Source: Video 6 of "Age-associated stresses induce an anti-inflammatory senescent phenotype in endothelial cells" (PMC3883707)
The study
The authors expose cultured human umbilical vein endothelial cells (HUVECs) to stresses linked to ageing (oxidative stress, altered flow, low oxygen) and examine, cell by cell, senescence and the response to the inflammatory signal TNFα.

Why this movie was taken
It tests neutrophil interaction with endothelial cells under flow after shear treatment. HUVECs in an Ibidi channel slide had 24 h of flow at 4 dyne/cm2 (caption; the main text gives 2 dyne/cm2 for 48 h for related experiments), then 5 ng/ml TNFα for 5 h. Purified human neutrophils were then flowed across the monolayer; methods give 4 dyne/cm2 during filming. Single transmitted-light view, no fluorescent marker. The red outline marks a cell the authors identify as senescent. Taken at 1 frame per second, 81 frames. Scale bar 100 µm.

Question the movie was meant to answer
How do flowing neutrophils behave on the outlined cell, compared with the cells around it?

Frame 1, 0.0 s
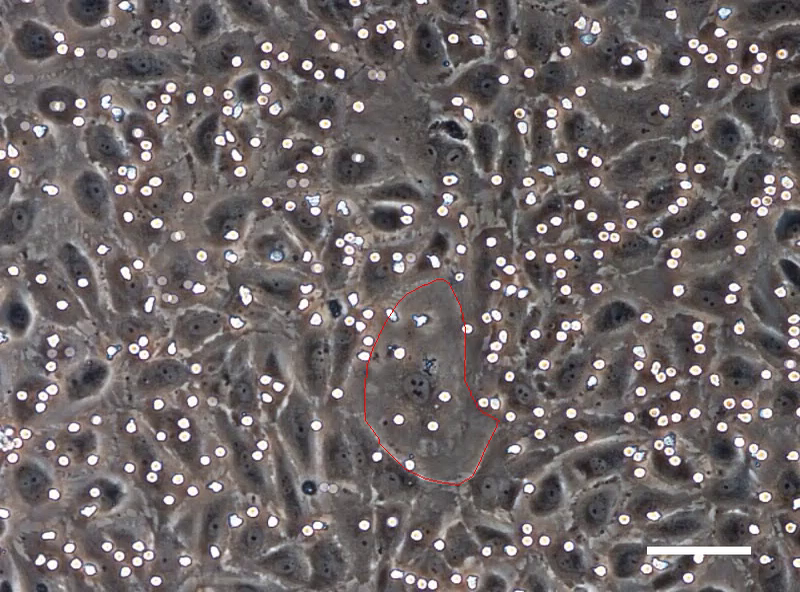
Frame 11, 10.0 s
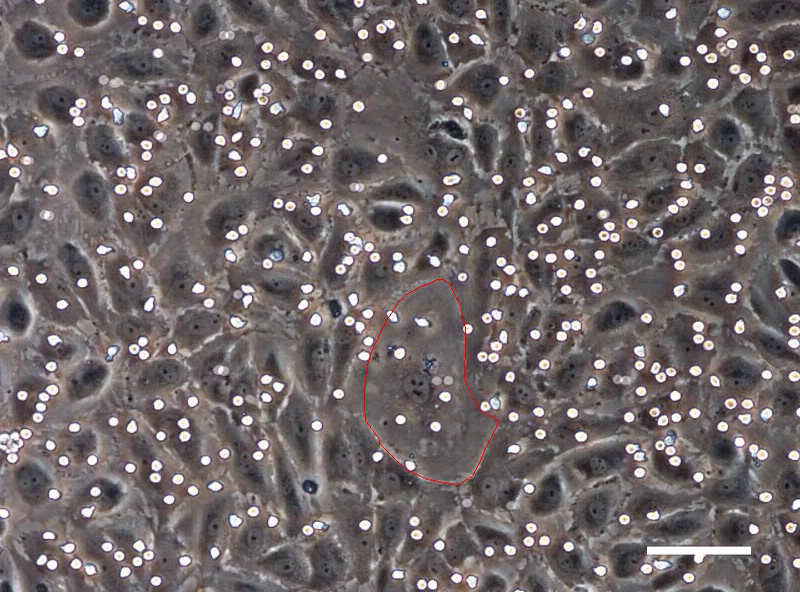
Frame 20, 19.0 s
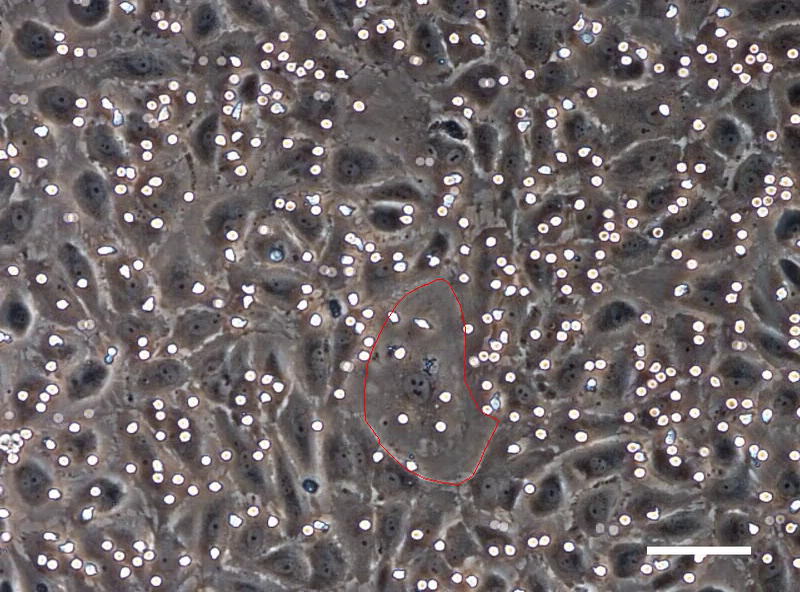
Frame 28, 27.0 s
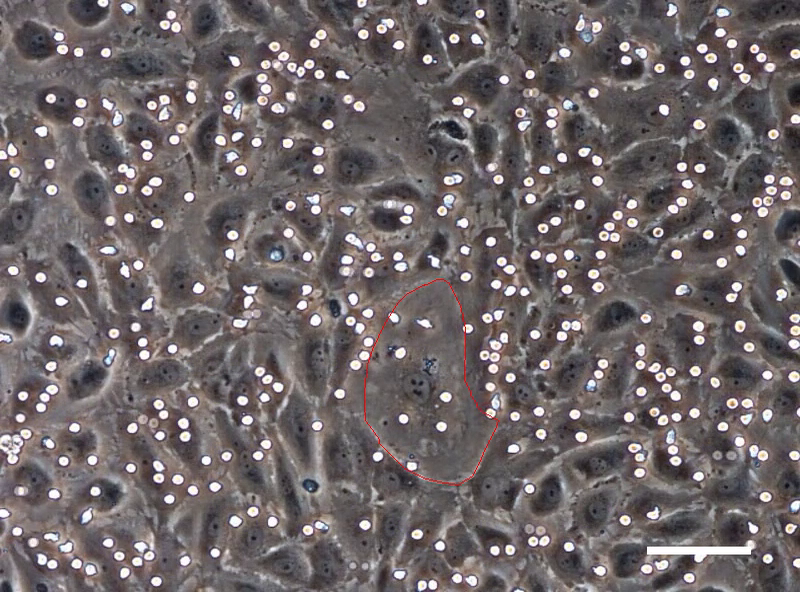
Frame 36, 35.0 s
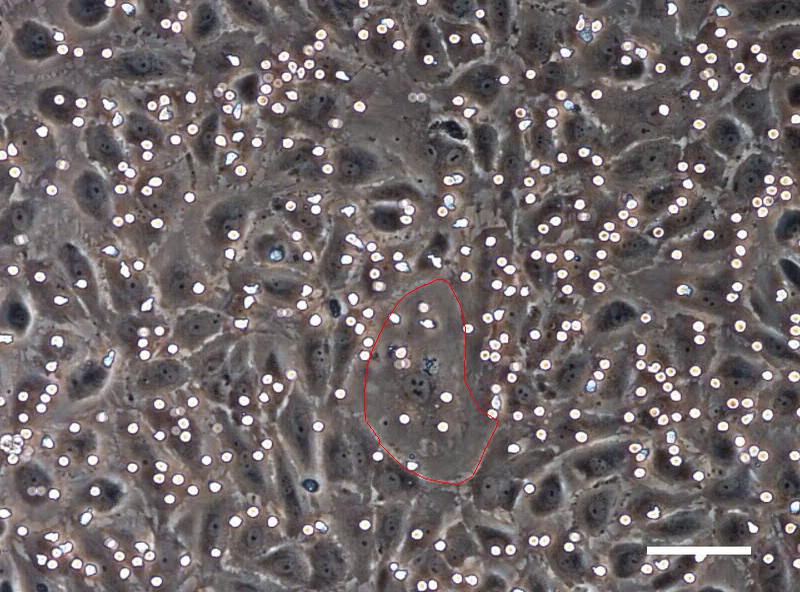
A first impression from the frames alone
The outlined cell captures and brakes neutrophils but turns none of the followed newcomers into lasting arrest in its interior. Seen: seven newcomers were followed across this cell. Three appeared mid-cell with no slow approach (about 1, 7 and 11 s). All slowed or paused, none stayed in the interior, and all stopped at or just beyond the downstream border. All seven older residents are still attached at 80 s, and density is about half that of the rest of the field. Established: selectins mainly mediate tethering and rolling, while chemokine-triggered β2 integrin binding to ICAM-1 mediates arrest. Inference: the weak step may be rolling-to-arrest (less presented chemokine or ICAM-1, or a rolling path too short for activation) rather than capture. Long-lasting residents could have needed more contact time or arrived under other conditions. This is one cell with uneven traffic, and equally empty neighbouring areas exist.

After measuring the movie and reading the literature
Neutrophils roll faster across one outlined cell
White blood cells crossed one large, supposedly aged vessel-lining cell about twice as fast as they rolled elsewhere and mostly stopped or slowed just past it, although the paper presents this cell as an example that still responds to inflammation by holding neutrophils.

What is missing comes first. The movie has no adhesion-molecule stain, one outlined cell and seven newcomers, and the strict track-level speed test in this movie is not significant (p=0.14; 2 of 4 paired tracks faster inside). Any cause is inference.

Neutrophils tether, roll, then arrest. The first reader proposed that this cell captures and brakes neutrophils but fails at arrest. The events are largely right: seven newcomers, three appearing mid-cell and a fourth behind a visible streak, none arrested in the interior, residents retained, density about half. Three of six residents nevertheless creep 14-24 um.

"Brakes" is wrong for most of them. The median rolling step is about 12 um/s against 5.7 elsewhere, above 106 of 106 same-shaped placements, and 7 of 8 crossers move faster inside than in the flanks. Kymographs show it directly for the two newcomers followed throughout: they creep to the upstream border, sprint across and slow beyond. One newcomer (527) and a rim grazer (425) rolled slowly inside, and three tracks contribute only one or two rolling steps each. Slowing is concentrated downstream (81% of mobile time near standstill vs 50%), but one of seven later rolled on.

Selective failure of arrest is not shown: 0 arrests of 10 s against 1.15 expected (P=0.32). The first reader's own refuting test therefore cannot tell the cell from its surroundings.

The other shear movie, also one outlined cell, repeats fast rolling: 12.8 vs 5.8 um/s and 7 of 7 paired tracks faster, though a second test is weaker (5 of 6; 4% of shams match). Short stalls are also rarer than expected there (3 s: 1 vs 7.7, P=0.004). It does not repeat the downstream pile-up, and captures fewer newcomers (1 vs median 6).

The paper labels that cell anti-inflammatory and this one pro-inflammatory. Rolling speed does not separate these two cells; resident number does (six versus one or two).

The best reading is weak selectin bonding, about 50%. Density explains little of speed, and collisions do not explain stalls. Unoutlined patches are equally fast, one broad and flat-looking, so nothing here ties fast rolling to senescence.

The nearest paper is the source itself, which describes skipping on other cells. In mouse progerin endothelium, neutrophil crawling changes at cell borders with the opposite sign. What remains new is two measured cells that do not fit a two-class label neatly. Fig 7 and Fig 4 were opened; the other figures were not.

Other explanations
1. Selective failure of rolling-to-arrest (first reader), about 10%. For: 0 arrests >=10 s in 296 px rolled. Against: only 1.15 expected at the field rate (P=0.32); 3 s stalls 1 vs 3.9 (P=0.10). In s005, 10 s arrests 1 vs 2.65 (P=0.26), but short stalls are fewer than expected: 3 s 1 vs 7.7 (P=0.004), 5 s 1 vs 5.2 (P=0.04), which goes partly in its favour but is also what faster rolling predicts. The two cannot be separated without ICAM-1 and chemokine staining.
2. Contact path too short for activation, about 10%; not testable here.
3. Fewer neutrophil collisions in sparse areas, about 15%. For: sparse patches tend to be fast (rho -0.09, p=0.009, very weak). Against: low-density main discs have median 5.9, 95th percentile 8.7, versus about 10-17 in central discs of the cell; some rim discs of the cell are only 4.4-5.2.
4. Chance or uneven traffic over one cell, about 15%. For: seven newcomers, overlapping shams, p=0.14 by track. Against: s005.
5. Local shear or cell height: untested; cell height was not measured.
6. Tracking artefact, <5%: kymographs show the speed change for 105 and 439 directly, though fast movers may be missed more often in dense areas.
Separate, for the stopping place: bumping into adherent neutrophils is not supported (neighbour distance 14.1 px at stalls vs 13.7 while rolling).

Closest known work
Nearest: PMC3883707 (source, opened). Same: skipping over some senescent cells under flow. Left as new: the two measured rolling speeds, and the fact that the cell labelled pro-inflammatory rolls neutrophils as fast as the one labelled anti-inflammatory (1 cell each).
PMC11387759 (opened, passages): progerin endothelium in mice; 8 neutrophils sped up on moving from senescent to normal cells. Same: speed switch at a cell border. Differs: crawling, opposite sign, in vivo.
PMC4326911 (opened, passages): same group, adhesion scored by eye; no rolling speed in those passages.
PMC9719218, PMC11351379: search results only.
Five searches showed no per-cell rolling speed on senescent endothelium; that is a limited search.

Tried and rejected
Two earlier detectors were dropped (no output; about 760 detections per frame, including endothelial borders). Permanent arrest is uninformative: 58% of main placements also have none. Speed contrast by rolling threshold 2, 3, 5 px/s: 7.2 vs 4.2; 11.6 vs 5.8; 12.0 vs 8.4, so it shrinks at the highest threshold. Collision stopping was not supported. s003 was viewed, not tracked.

